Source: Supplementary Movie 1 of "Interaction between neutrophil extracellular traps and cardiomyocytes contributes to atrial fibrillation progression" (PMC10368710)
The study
The authors ask whether neutrophil extracellular traps (NETs: DNA fibres carrying neutrophil proteins) play a part in atrial fibrillation. They test what NETs do to cultured cardiomyocytes and what makes neutrophils release NETs.

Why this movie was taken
To follow living cardiomyocytes continuously in medium containing NETs. The cells are primary cardiomyocytes from neonatal rats, in a 35 mm glass-bottom dish. NETs came from PMA-stimulated rat neutrophils; the general treatment dose was 5–10 µg/mL, measured as DNA. Imaging is label-free 3D holotomography (Nanolive): grey level reflects refractive index, and no fluorescent marker is described. Single panel, with no label, clock or scale bar in the two frames seen. Methods state one image every 15 min for 15 h, but the file has 217 frames, so its real timing is uncertain. The first and last frames look quite different; whether the file is one continuous field is unsure.

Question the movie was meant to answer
Do the shape, size or visible contents of cardiomyocytes change during incubation with NETs, and if so, where and when?

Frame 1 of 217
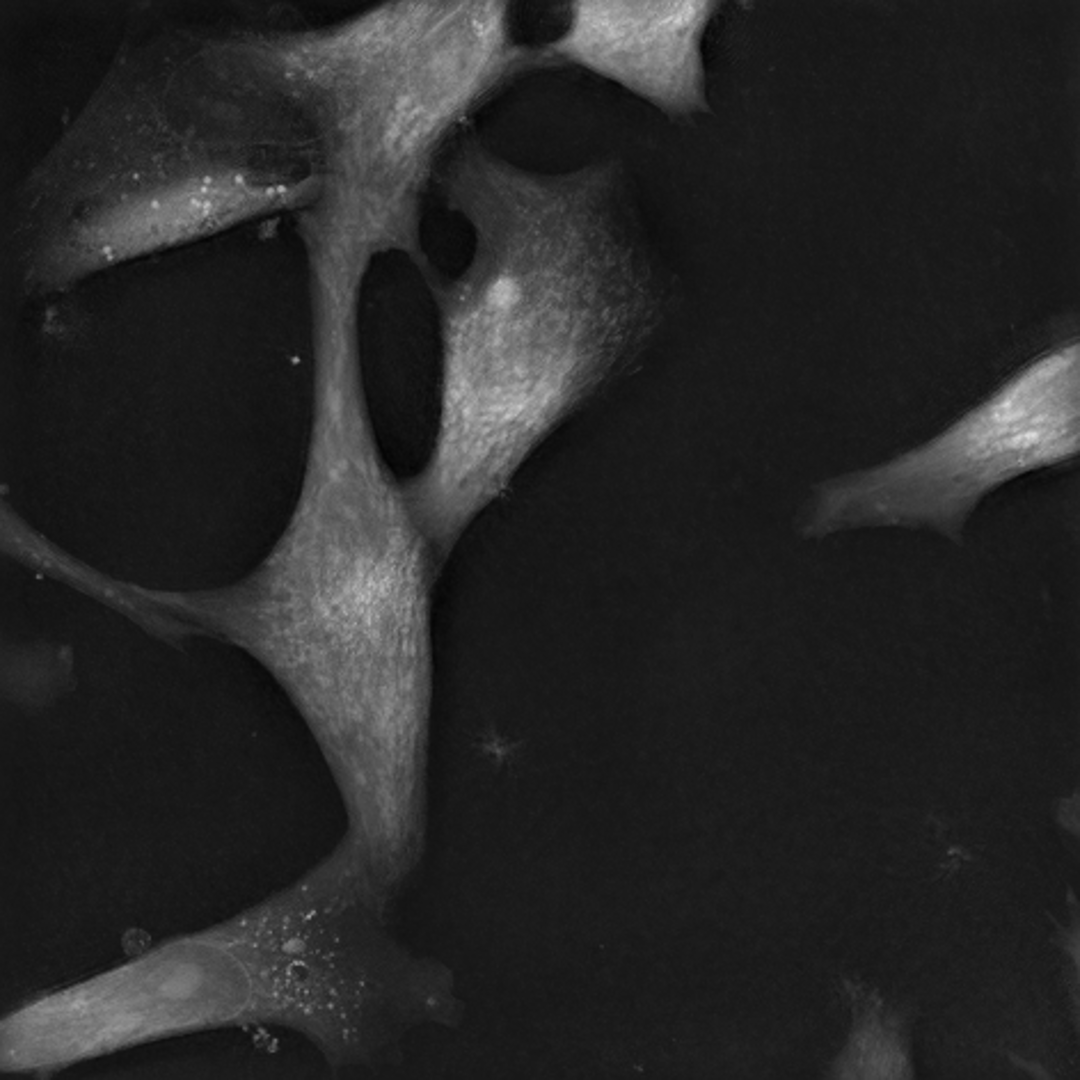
Neonatal rat cardiomyocytes grow here as a sparse network, pulling on the glass and on one another through adhesions. In such cultures, neighbouring cells couple through junctions that carry force and current, while densely packed mitochondria supply ATP to the myofibrils and ion pumps. Contrast comes from refractive index, roughly the local density of dry mass, so protein-rich cytoplasm and lipid stand out without a label.

The experiment asks whether NETs injure these cells. NET histones and proteases can permeabilise membranes and damage mitochondria in other systems, so swelling, blebbing, retraction, or a change in internal texture would be informative.

At this point the cells look intact and well attached. The central cells keep tapered, tensed outlines with smooth concave edges and meet through broad processes; their dense interiors show fine grain running along the long axis, probably myofibrils with mitochondria between them. The lower cell has a clear nuclear outline with a nucleolus, and beside it a cluster of dense granules, probably lipid droplets or lysosomes, next to a thin lamella. The flatter cell at the upper left could be a fibroblast, a common contaminant. No cell is rounded or obviously blebbing. NETs cannot be identified, and one frame cannot show beating.

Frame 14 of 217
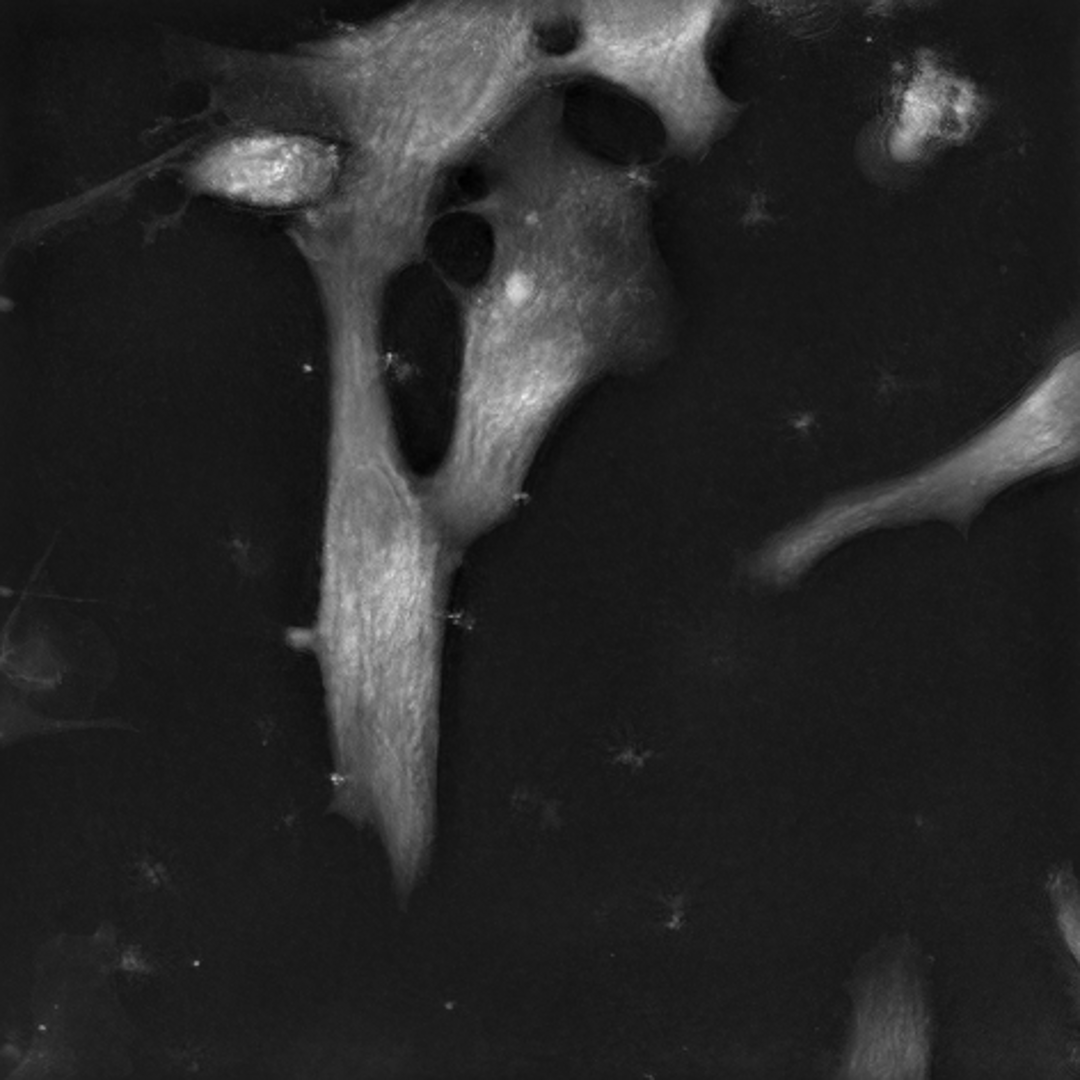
The network is losing contacts from its edges while its core holds. The lower granule-rich cell narrows, pulls away to a thin tether and leaves the field. The central cell's side process then thins and lets go between frames 12 and 14. Its concave flank straightens, leaving a short stub, as expected when a contractile cell loses an anchor that had balanced its actomyosin tension. Its fibrous grain now runs more evenly along its length, and its junctions with the upper neighbours persist.

The dense cell at the upper left shortens, partly re-extends, then compacts into an oval as the adjoining flat cell withdraws, leaving thin strands. Failing adhesion would explain this, and the rising density fits packing of the same contents into a thicker body. The lower cell may simply have migrated.

Star-shaped deposits become more numerous, but most do not hold their place from one frame to the next, so they are loose debris drifting near the glass, possibly NET aggregates or cell remains. A rough, dense body appearing late may be a dying cell that drifted in. Without an untreated control, none of this can be assigned to NETs.

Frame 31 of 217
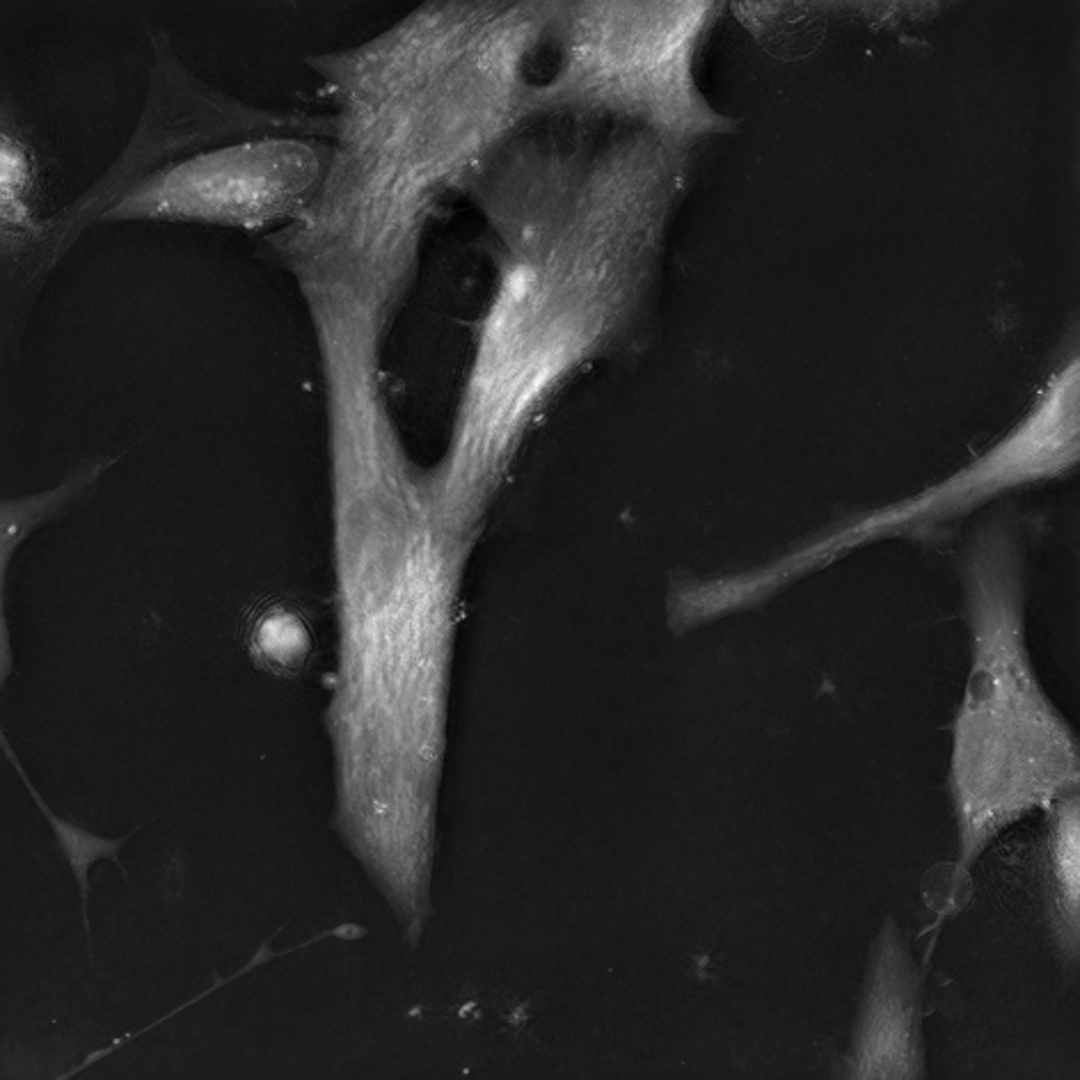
The cells are still crawling, spreading and remodelling contacts, so the culture is not in general collapse. A motile cell enters beside the slender cell, probably a fibroblast or macrophage. Its leading edge throws up curved ruffles, as branched actin pushes membrane outward, and by frame 28 clear low-index vacuoles sit just behind them. They are probably macropinosomes, fluid gulped as ruffles fold back, although injury vacuolation could look similar. By frame 31 few remain, and the cell has polarised, reaching a broad process to the slender cell, whose own tip also advances.

On the other side of the network a second, flat cell laden with dense granules spreads in from about frame 24, shows a nucleus, then narrows and withdraws by 31. A thin beaded process from another out-of-field cell lengthens toward the central cell's foot.

In the central network, a thin lamella closes the upper gap by frame 23, while the strands crossing the inner gap thin and part, leaving one larger opening.

The compact oval cell re-elongates and shows a clear nucleus, so its earlier rounding was reversible, not early death. The rough body drifts through, and the star-shaped deposits keep shifting and then thin out.

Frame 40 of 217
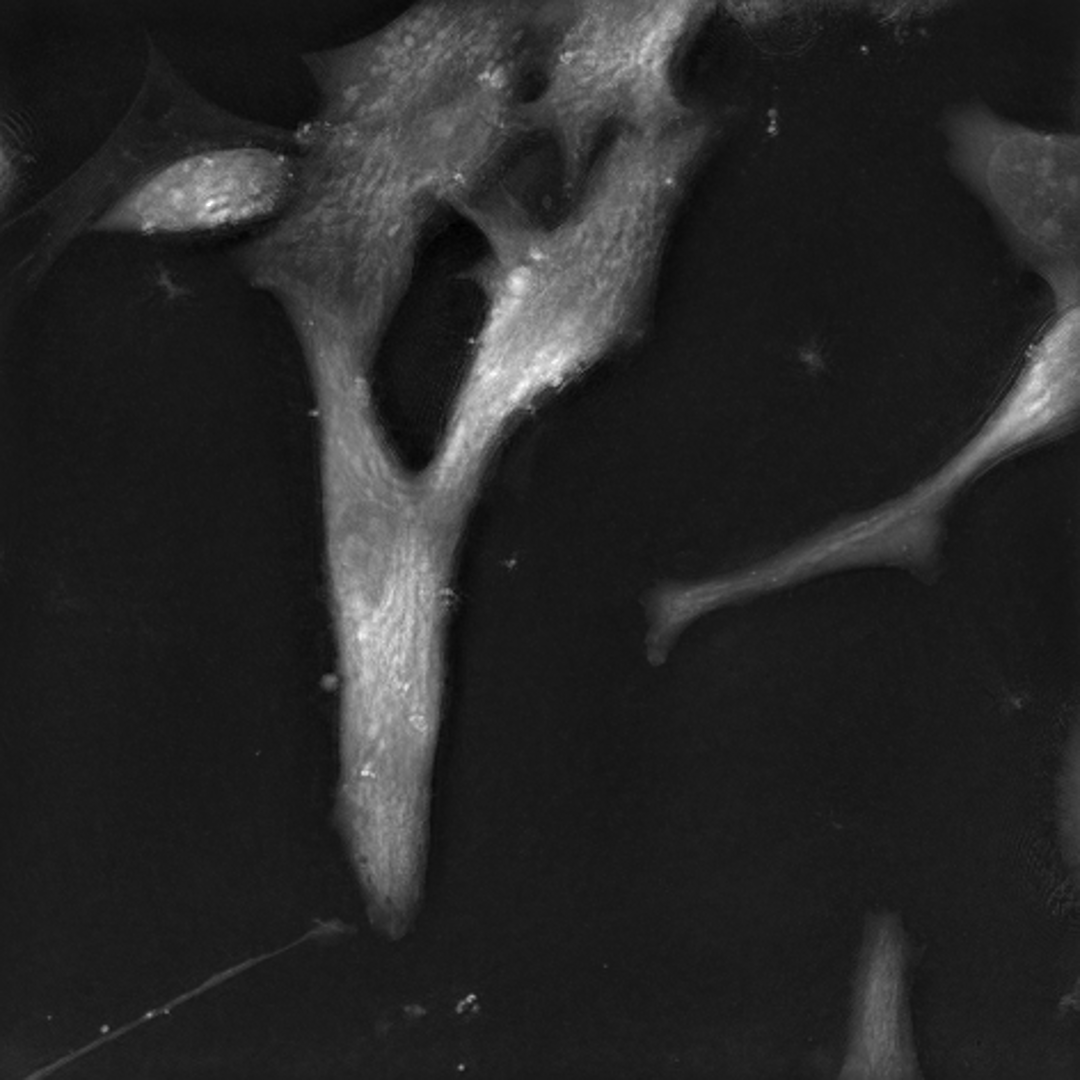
The central network is losing cell-to-cell contact from within, while its long arms stay attached and fibrous. The thin sheet that had closed the upper gap is stretched into radial strands at frame 31, then tears open at about frames 33–35, leaving a few narrow bridges; by 40 the hole is already faintly denser than bare glass, so a thin film may be spreading back. Contractile pull on a thin, weakly anchored lamella would do this, and fewer bridges probably mean less mechanical and electrical coupling there. The cell above the left arm also shows more dense granules, possibly lipid droplets or lysosomes, though a focus shift could contribute.

The vacuolated motile cell moves along the slender cell and leaves by frame 35, so its vacuoles did not stop it crawling. The slender cell keeps a side lamella near that contact, which broadens into a triangle as its tip bends into a hook; another nucleated cell arrives beside it.

The oval cell compacts again and grows denser, so its shape is cycling. No blebbing or lysis is evident, and NETs cannot be blamed without a control.

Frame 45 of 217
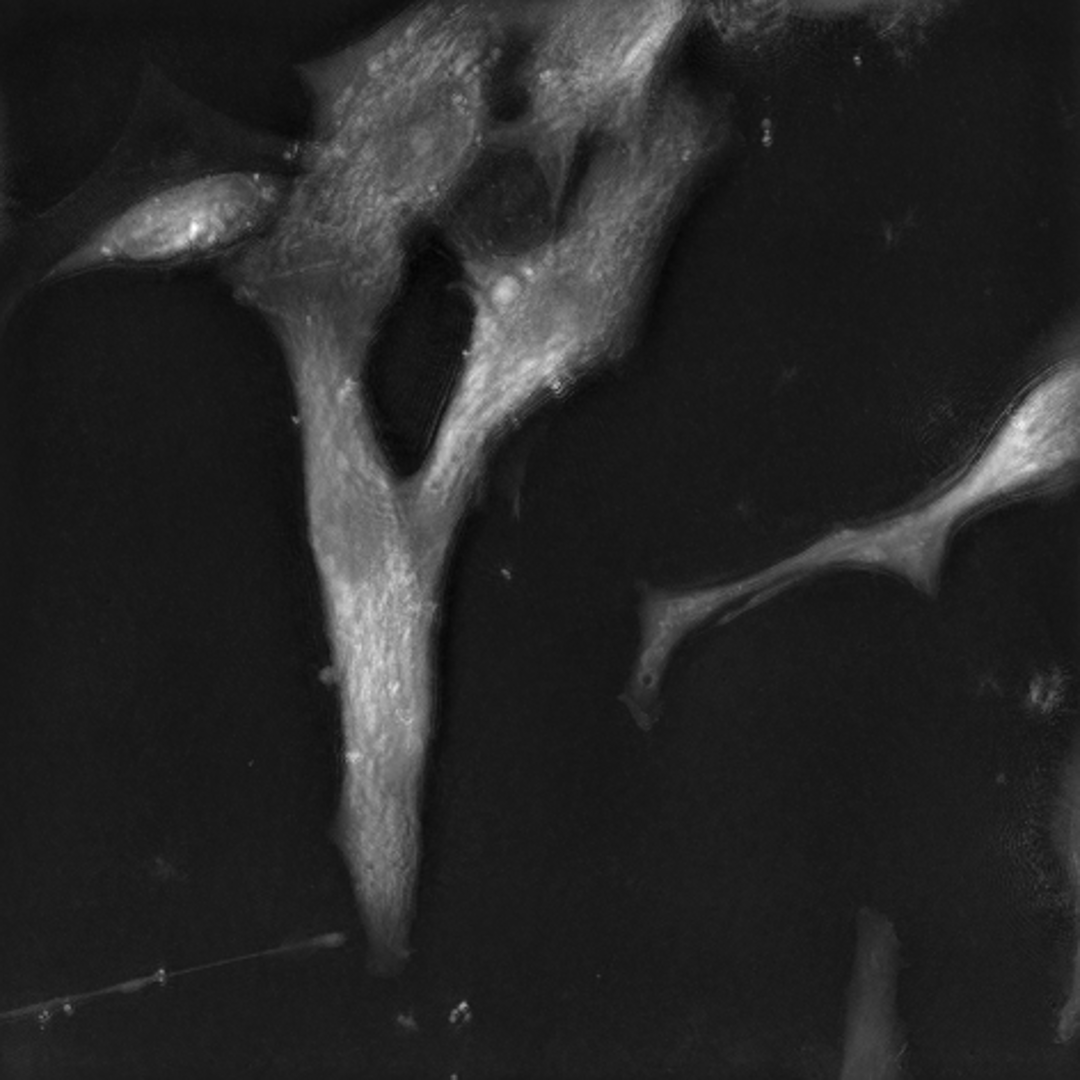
The cells are redistributing their contacts and protrusions rather than failing. The slender cell loses its nucleated neighbour between frames 41 and 42, yet keeps advancing: its hooked tip lengthens into a footed process holding one small vacuole. A thin flap spreads from its flank at frame 43 and shrinks to a strand by 45, probably a lamellipodium that found no firm adhesion. Its triangular side lamella sharpens to a point with concave edges, as expected when tension pulls against a lasting anchor.

In the central network, the diagonal bridge between the two openings thins until only a faint sheet remains. The upper opening grows steadily denser than bare glass through 45, so a thin film is probably refilling it, and the contact lost there is at least partly made good. The granular cell above the left arm now shows an intact nucleus.

The oval cell tapers again, continuing its reversible cycling, and the thin process at lower left pivots around its tip, probably as its out-of-field cell moves. No cell blebs or lyses.

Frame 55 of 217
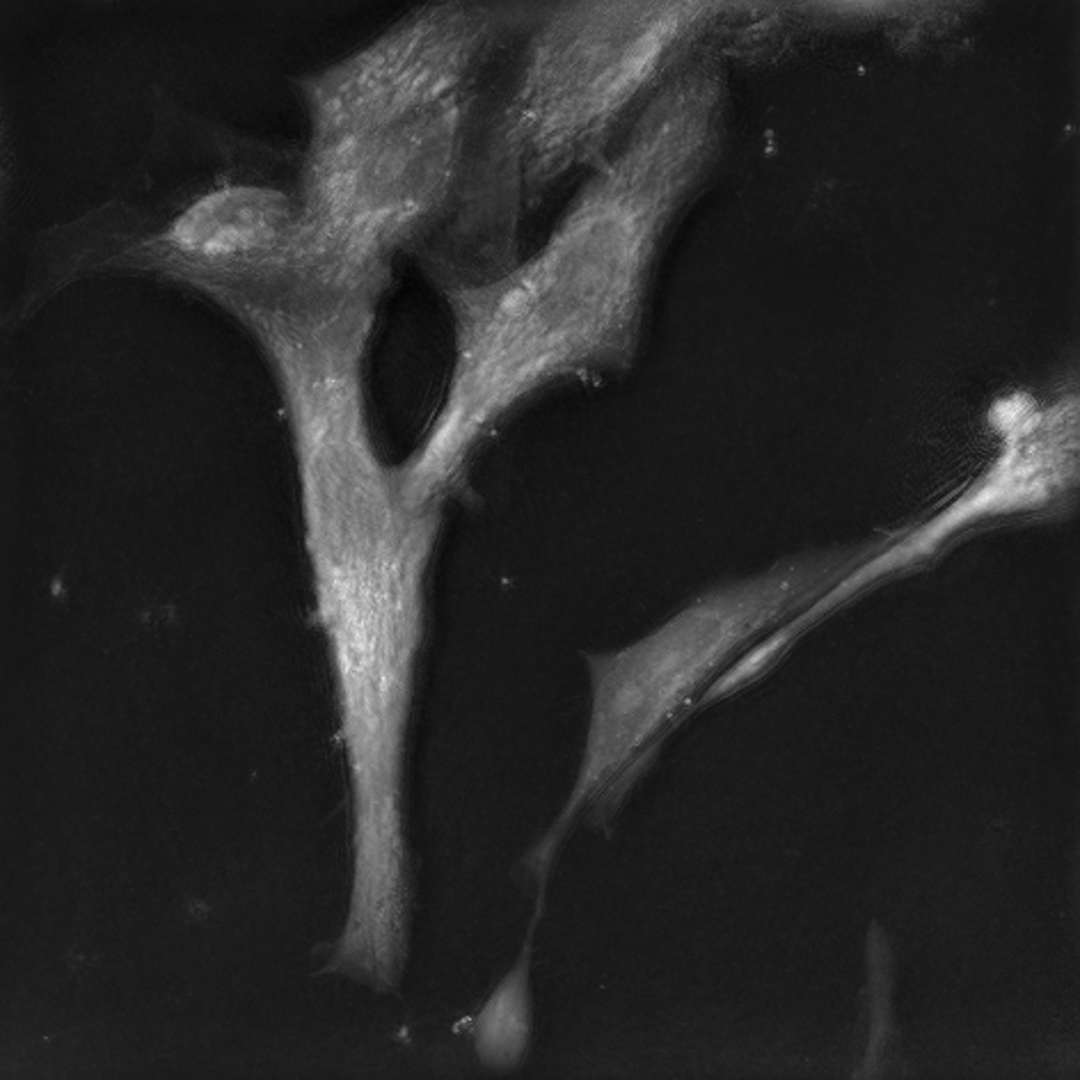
A migrating cell uses the slender cell as a track, then turns back, so front-rear polarity is still switchable. It enters by frame 48 with an oval nucleus and a ruffled front, overtakes the slender cell's tip and fans out on the glass by 52. A new ruffle then forms at the opposite end, and by 55 its body has moved back, drawing its former front into a thin, bulb-ended tail. Probably Rac-driven protrusion shifted to the new front while myosin contracted the old one; a fibroblast seems likely.

The slender cell loses its triangular anchor after 53. A dense, round body sits on its shoulder from 48 and becomes lobed: possibly a first bleb, or an attached dying cell or debris.

The thin process touches the central cell's foot, then detaches by 52, leaving a small spur there. A thin sheet refills part of the upper opening, while the oval cell rounds against the network. None of this establishes NET injury.

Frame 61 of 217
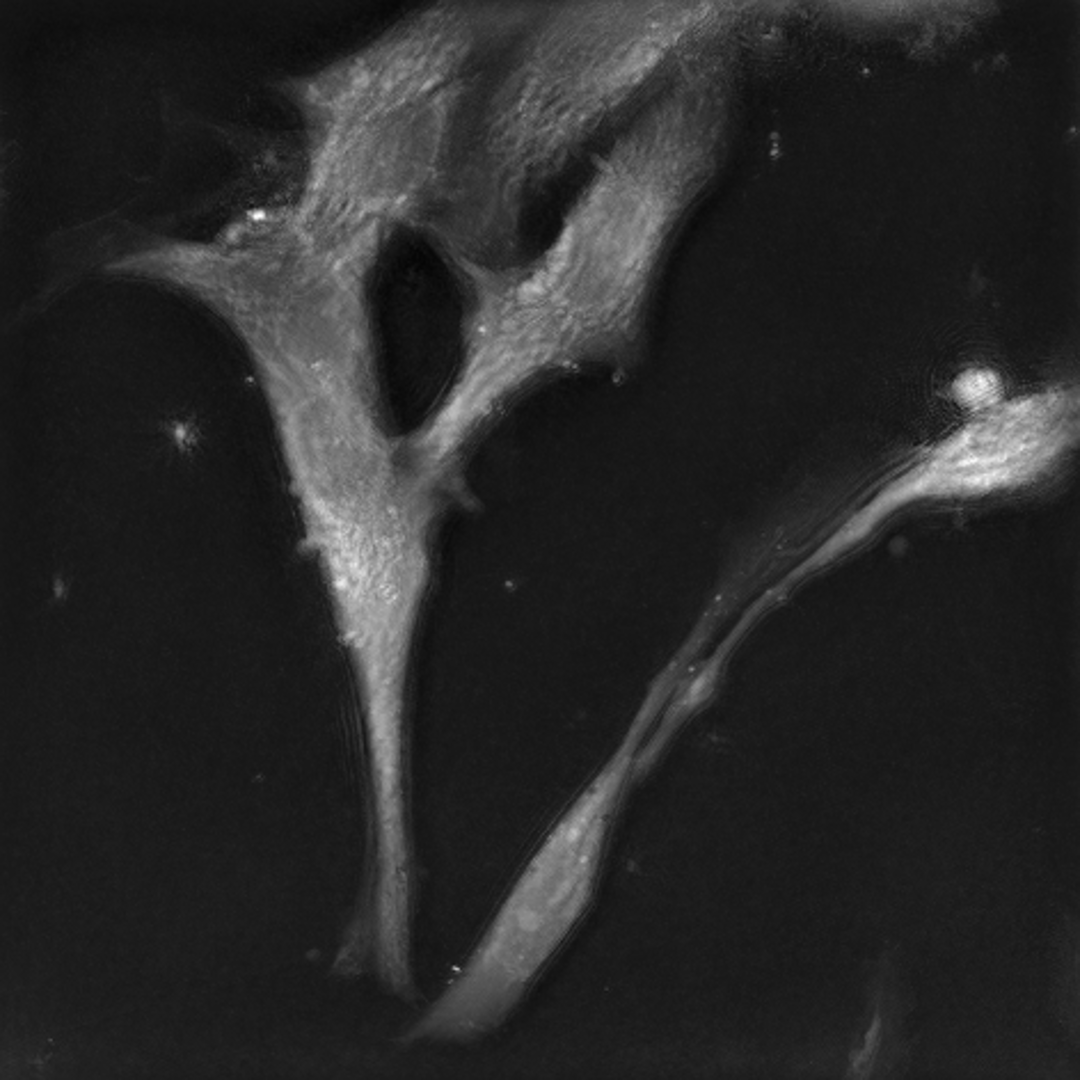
The migrating cell reverses a second time, so its earlier turn was not a lasting change of direction. Its body rounds up beside the slender cell at frames 56–57, a thin new lamella spreads on the side of the old tail, and the nucleus and cytoplasm follow as the bulb-ended tail is resorbed. By 59 it fans out near the central cell's foot, and by 61 it is a spindle trailing along the slender cell.

The central cell's long arm narrows from 58 onward, most clearly by 61, leaving a thin sheet at its foot while mass gathers above. Probably its lateral adhesions are yielding to actomyosin tension; contact from the newcomer might contribute.

The oval cell loses its outline after 57, leaving dense granules: it may have fragmented or slipped beneath the network, so its cycling no longer looks simply reversible. The round body still touches the slender cell's shoulder but keeps its own outline against a smooth cell edge, favouring an attached body over a bleb, though a shed fragment remains possible.

